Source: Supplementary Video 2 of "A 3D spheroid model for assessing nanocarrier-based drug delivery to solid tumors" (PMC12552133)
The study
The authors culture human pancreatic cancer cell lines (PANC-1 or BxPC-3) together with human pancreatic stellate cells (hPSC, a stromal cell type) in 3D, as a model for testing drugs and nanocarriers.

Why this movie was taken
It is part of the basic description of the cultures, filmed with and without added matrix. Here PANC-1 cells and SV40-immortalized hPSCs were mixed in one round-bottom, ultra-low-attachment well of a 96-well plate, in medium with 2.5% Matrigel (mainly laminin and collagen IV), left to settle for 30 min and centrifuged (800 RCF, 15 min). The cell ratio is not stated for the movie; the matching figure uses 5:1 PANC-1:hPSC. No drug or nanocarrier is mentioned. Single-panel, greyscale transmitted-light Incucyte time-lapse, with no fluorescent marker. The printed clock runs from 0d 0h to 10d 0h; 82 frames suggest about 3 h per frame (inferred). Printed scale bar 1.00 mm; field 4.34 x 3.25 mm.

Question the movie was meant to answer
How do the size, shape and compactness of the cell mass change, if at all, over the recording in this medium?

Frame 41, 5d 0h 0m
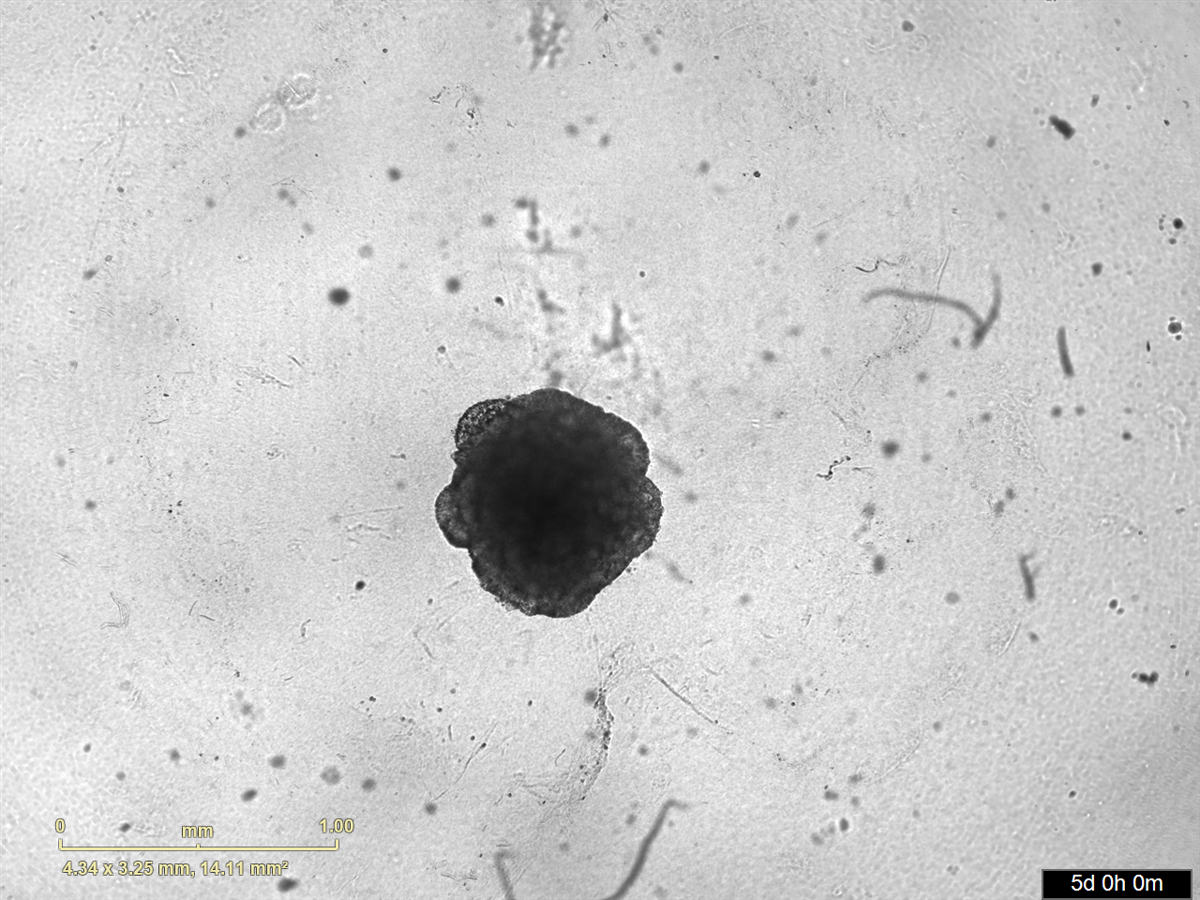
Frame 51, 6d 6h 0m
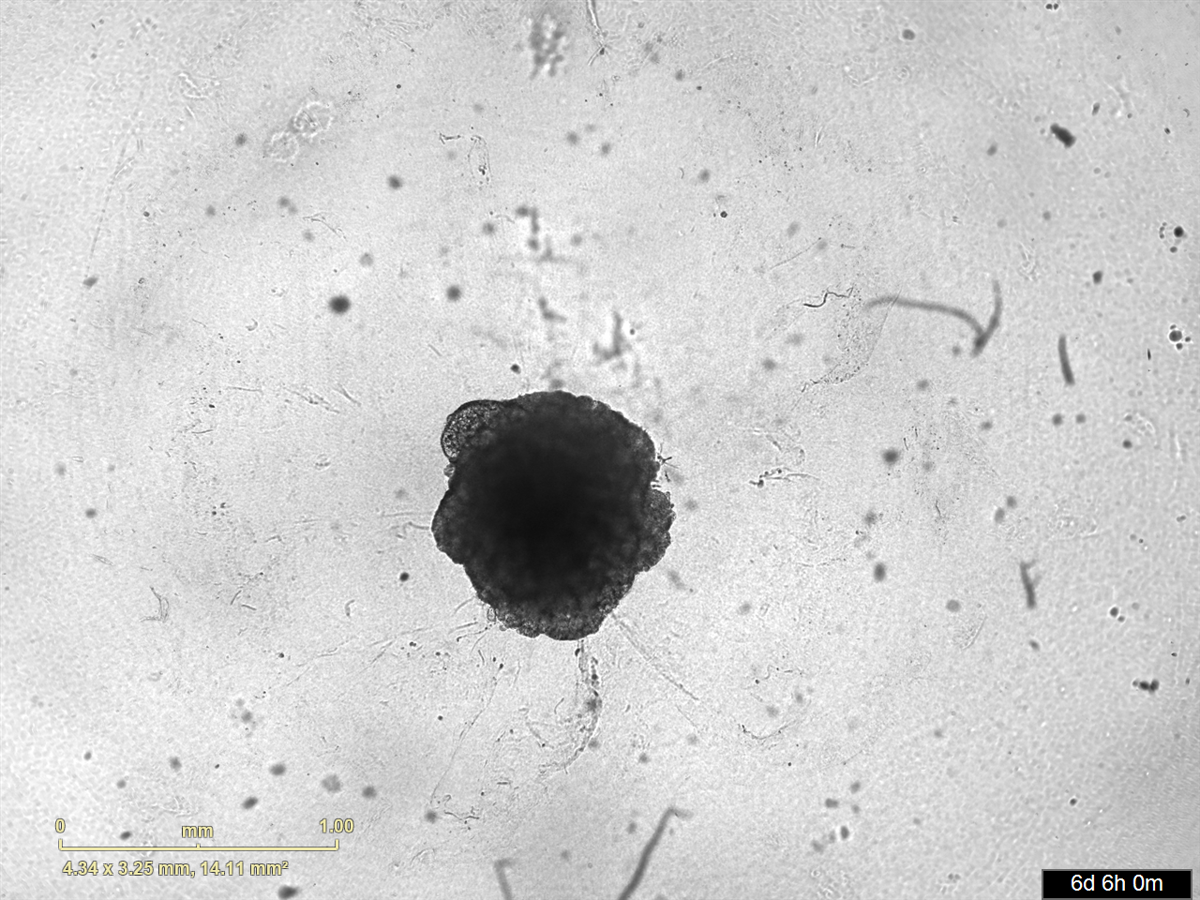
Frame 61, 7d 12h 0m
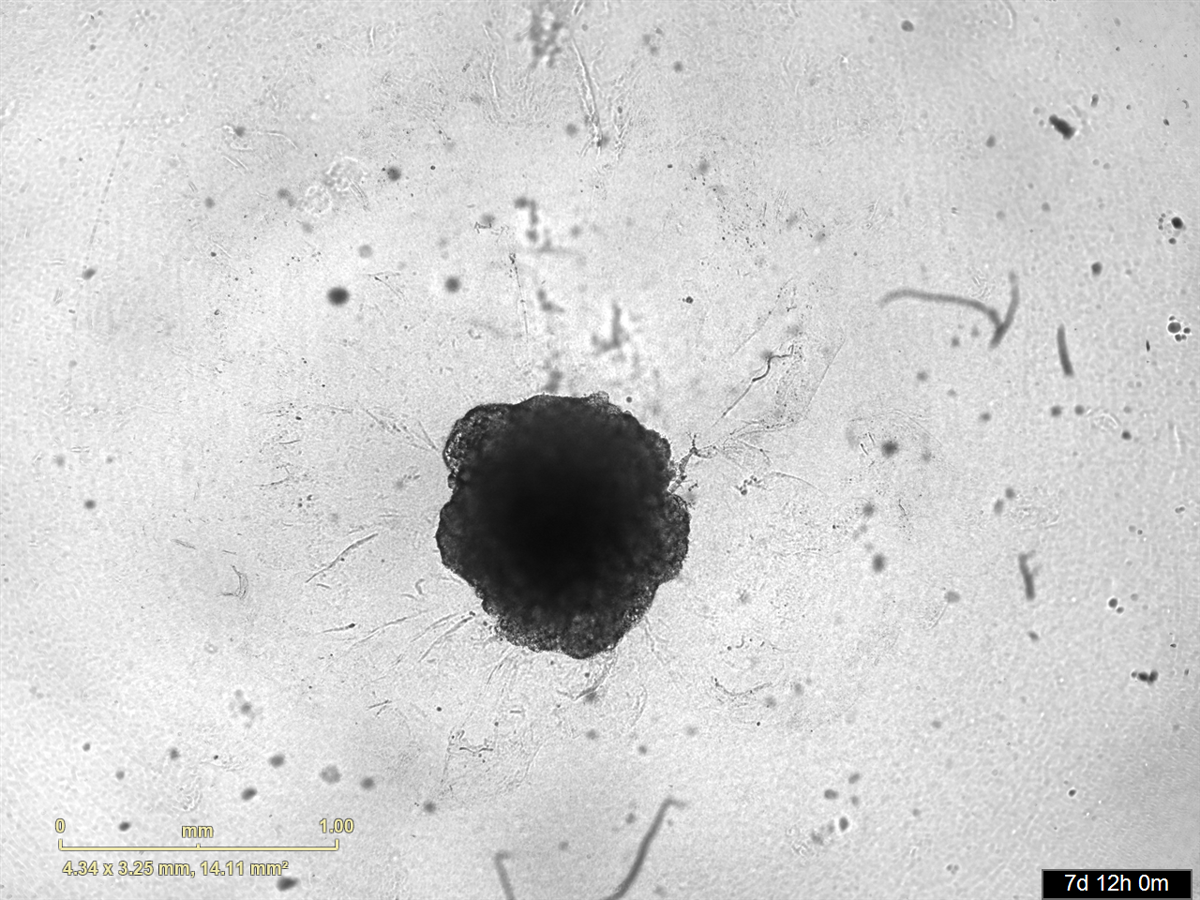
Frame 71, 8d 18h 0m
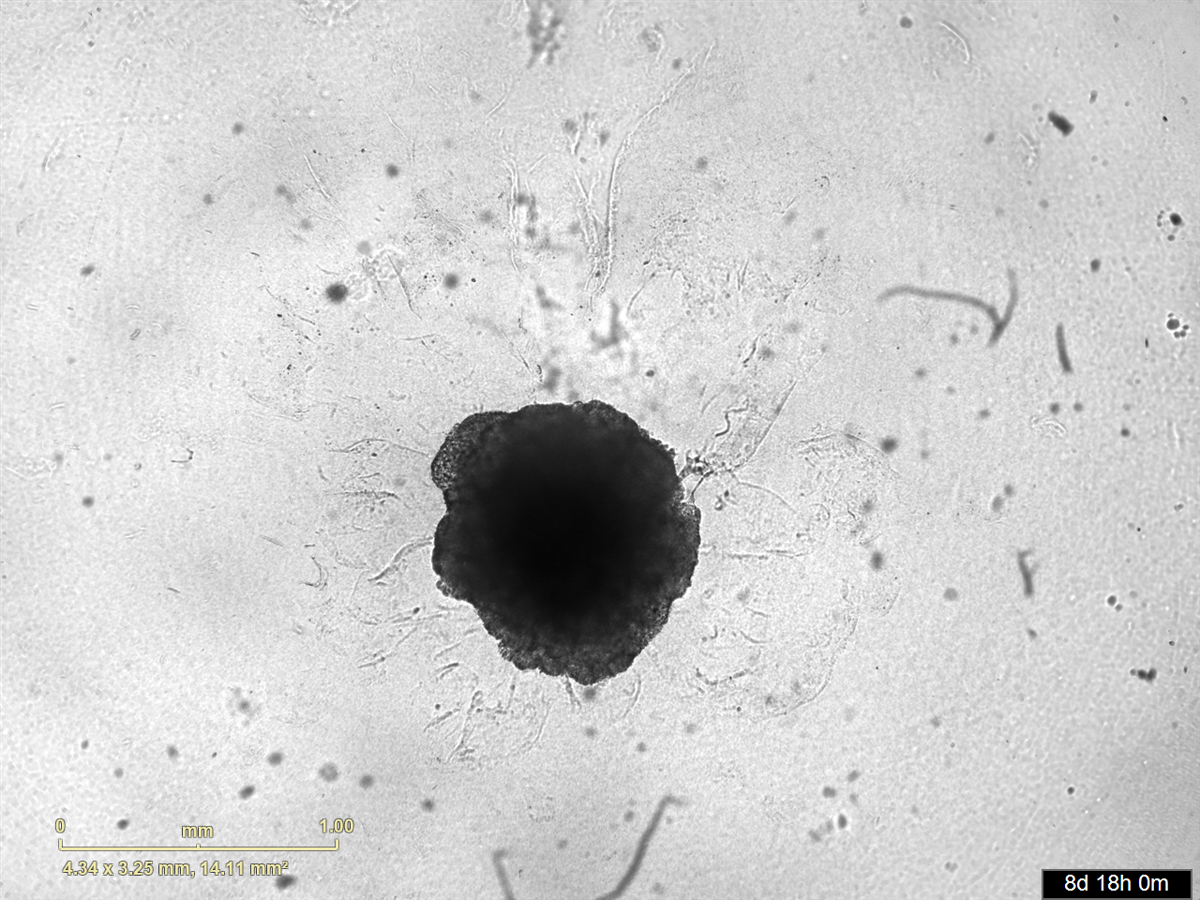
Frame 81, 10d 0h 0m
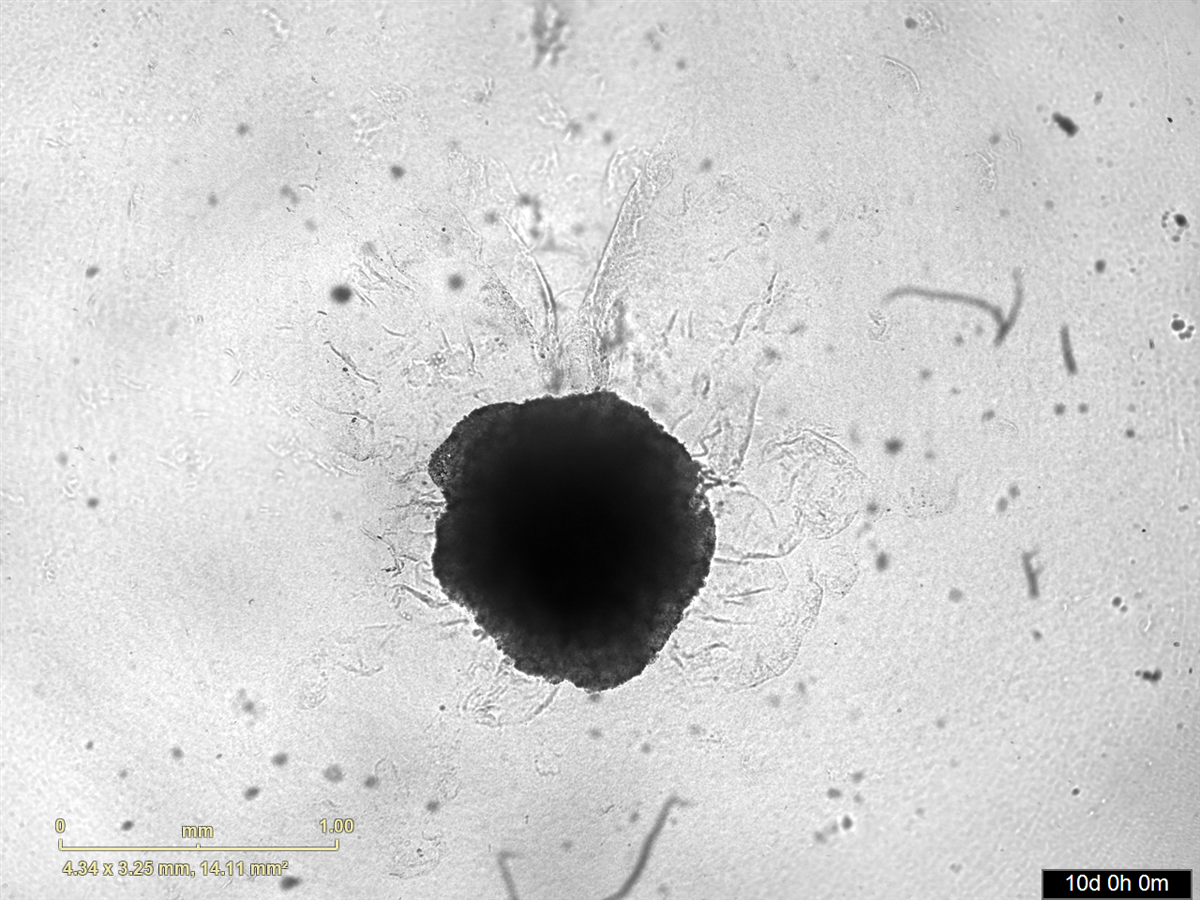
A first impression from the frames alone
The spheroid may be wrapping itself in gathered matrix that also carries particles to its surface. Seen: the margin advances outward at only about 1 µm/h while the film arrives at several µm/h. Strands reach the rim, and small bodies collect there, especially in the cleft. Inference: the incoming material must pile up, fold under the spheroid, enter it or be degraded. A self-gathered shell could alter nanocarrier access, either as a barrier or as a conveyor that concentrates particles at the rim. Some of the late increase in area and opacity could also be captured matrix instead of new cells. This bears on the model's use, but transmitted light does not show where the material goes.

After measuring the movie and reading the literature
Tumour spheroid reels in surrounding matrix film
In one filmed well, a growing ball of pancreatic cancer and stromal cells drags a surrounding film, probably dilute Matrigel, inward for days and compresses it outside its edge, but the movie cannot show whether the ball becomes wrapped, and the conspicuous bodies in its cleft grow out of it and are not delivered to it.

Whether the spheroid wraps itself in matrix cannot be tested in this movie: nothing labels the film and the mass is opaque. What can be tested is how the film moves, in one well.

From day 3 at the latest, film around the PANC-1:stellate spheroid moves inward in 99-100% of 2807 measured patches at frames 49-81, at about 4-7 um/h, while the margin grows outward at about 1 um/h. Two of two measured matrix-free movies show no such flow. Of three Matrigel movies, this one and BxPC-3 show gathering clearly; the lung model barely moves. BxPC-3 is also untidy, with mixed directions late on. That the film is Matrigel, and that cells pull it, is inferred.

The first reader expected material to pile up at the rim. Instead, projected area flux falls by half to three quarters between about 950 and 200 um from the rim, and late in the movie texture thickens over a belt about 200 um wide. In the earliest window, near and far speeds are equal, so that loss is convergence alone. Of two tracked objects, a body cluster slowed outside the rim, but a wavy filament kept coming. Some strands end at the rim, so partial coating or folding beneath remains possible.

The small bodies in the cleft are mostly not cargo. Spiky, branched forms appear on the rim at frames 46-47, change shape and link with the strand about ten frames later. They look like cells or protrusions leaving the spheroid. They come too late to have started the flow.

Captured matrix as a major part of late growth is not supported: area increases at a steady 2800-3120 um2/h from frame 25 to 81 and opacity scales with radius. The paper finds dividing cells at the edge and a diameter-viability correlation. Because flow was present throughout, a small contribution is not excluded.

The passages read do not discuss film gathering. SEM shows a patchy fibrous surface and staining a thin fibronectin rim, attributed to the spheroid's own synthesis. Figs S3 and S4 were not opened. Centripetal movement of basement-membrane matrix at 2-3 um/h over more than 500 um is already published, and inward deformation of collagen is well measured. This is a new case of a known behaviour. The practical hint, that the surroundings of such a spheroid change with culture age, needs labelled laminin and nanocarriers at early and late days.

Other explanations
1) Gathered film wraps the spheroid as a shell. For: strands touch the rim, the wavy filament kept approaching it, and dark texture rises two- to threefold in the nearest belts; SEM shows patches of ECM fibres. Against: most incoming area is compacted before 200 um; the fibronectin rim is attributed by the authors to the spheroid itself. 0.3, untested.
2) Film is drawn under the spheroid or degraded at the rim. For: several kymograph streaks end at the rim. Against: nothing visible beneath an opaque mass. 0.4 that some is; undecidable here.
3) Conveyor concentrating particles. For: one free cluster came about 450 um closer to the rim, and one filament about 310 um. Against: the conspicuous cleft bodies grow out of the spheroid. 0.15 as a meaningful conveyor; nanocarriers were not present.
4) Late area and opacity gain is captured matrix. Against: steady growth and opacity scaling with radius, peripheral Ki-67, diameter tracking CellTiter-Glo, r=0.98 (measured in drug-treated sets). For: the matrix-free spheroid grows little late (radius 537 to 557 um, frames 41-81), and flow was present throughout, so there is no clean before and after. 0.1 as a major contributor.
5) Sliding down the curved well or stage drift. Against: inward from most sides after registration, and matrix-free movies give zero. Registration used a window that contains some film. 0.08.

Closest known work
Nearest, PMC13768457 (opened at passages): MDA-MB-231 spheroids in basement membrane extract; landmarks move centripetally at 2-3 um/h (mean 2.9, n = 29) from beyond 500 um, and at a mean of 47 um/h without added invasion matrix, linked to protrusions. Same: basement-membrane matrix, inward motion, speed and range. Left as new: stromal co-culture in dilute 2.5% Matrigel over 10 days, and compression of the film before the rim, in one well.
PMC7192581 (opened at passages): radially symmetric inward deformation of collagen by spheroids, measured by PIV. Differs: embedded collagen, force measurement.
Abstract openings only: PMC12242829 (fibre network densification model); PMC6567511 (PANC-1 with stellate cells in collagen, fibre remodelling); PMC7162899 (engineered ECM gel capsules); PMC4684506 (basement membrane as diffusion barrier around acini).

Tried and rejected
Drift or focus as the cause: rejected by registration and zero flow in two matrix-free movies. Cleft bodies as delivered particles: rejected, they are on the rim about ten frames before the strand arrives. Late area or opacity jump: not found. Flow starting only at frame 51: rejected. General stall outside the rim: dropped, 1 of 2 tracked objects. Generality across Matrigel cultures: dropped, lung movie nearly still. BxPC-3+Matrigel PIV: inward in 68-75% of vectors at frames 3-22, but 72% outward near the mass at frames 51-68; the mass also moves and the film folds, so the late part is not support. First segmentation run returned nothing and was replaced.

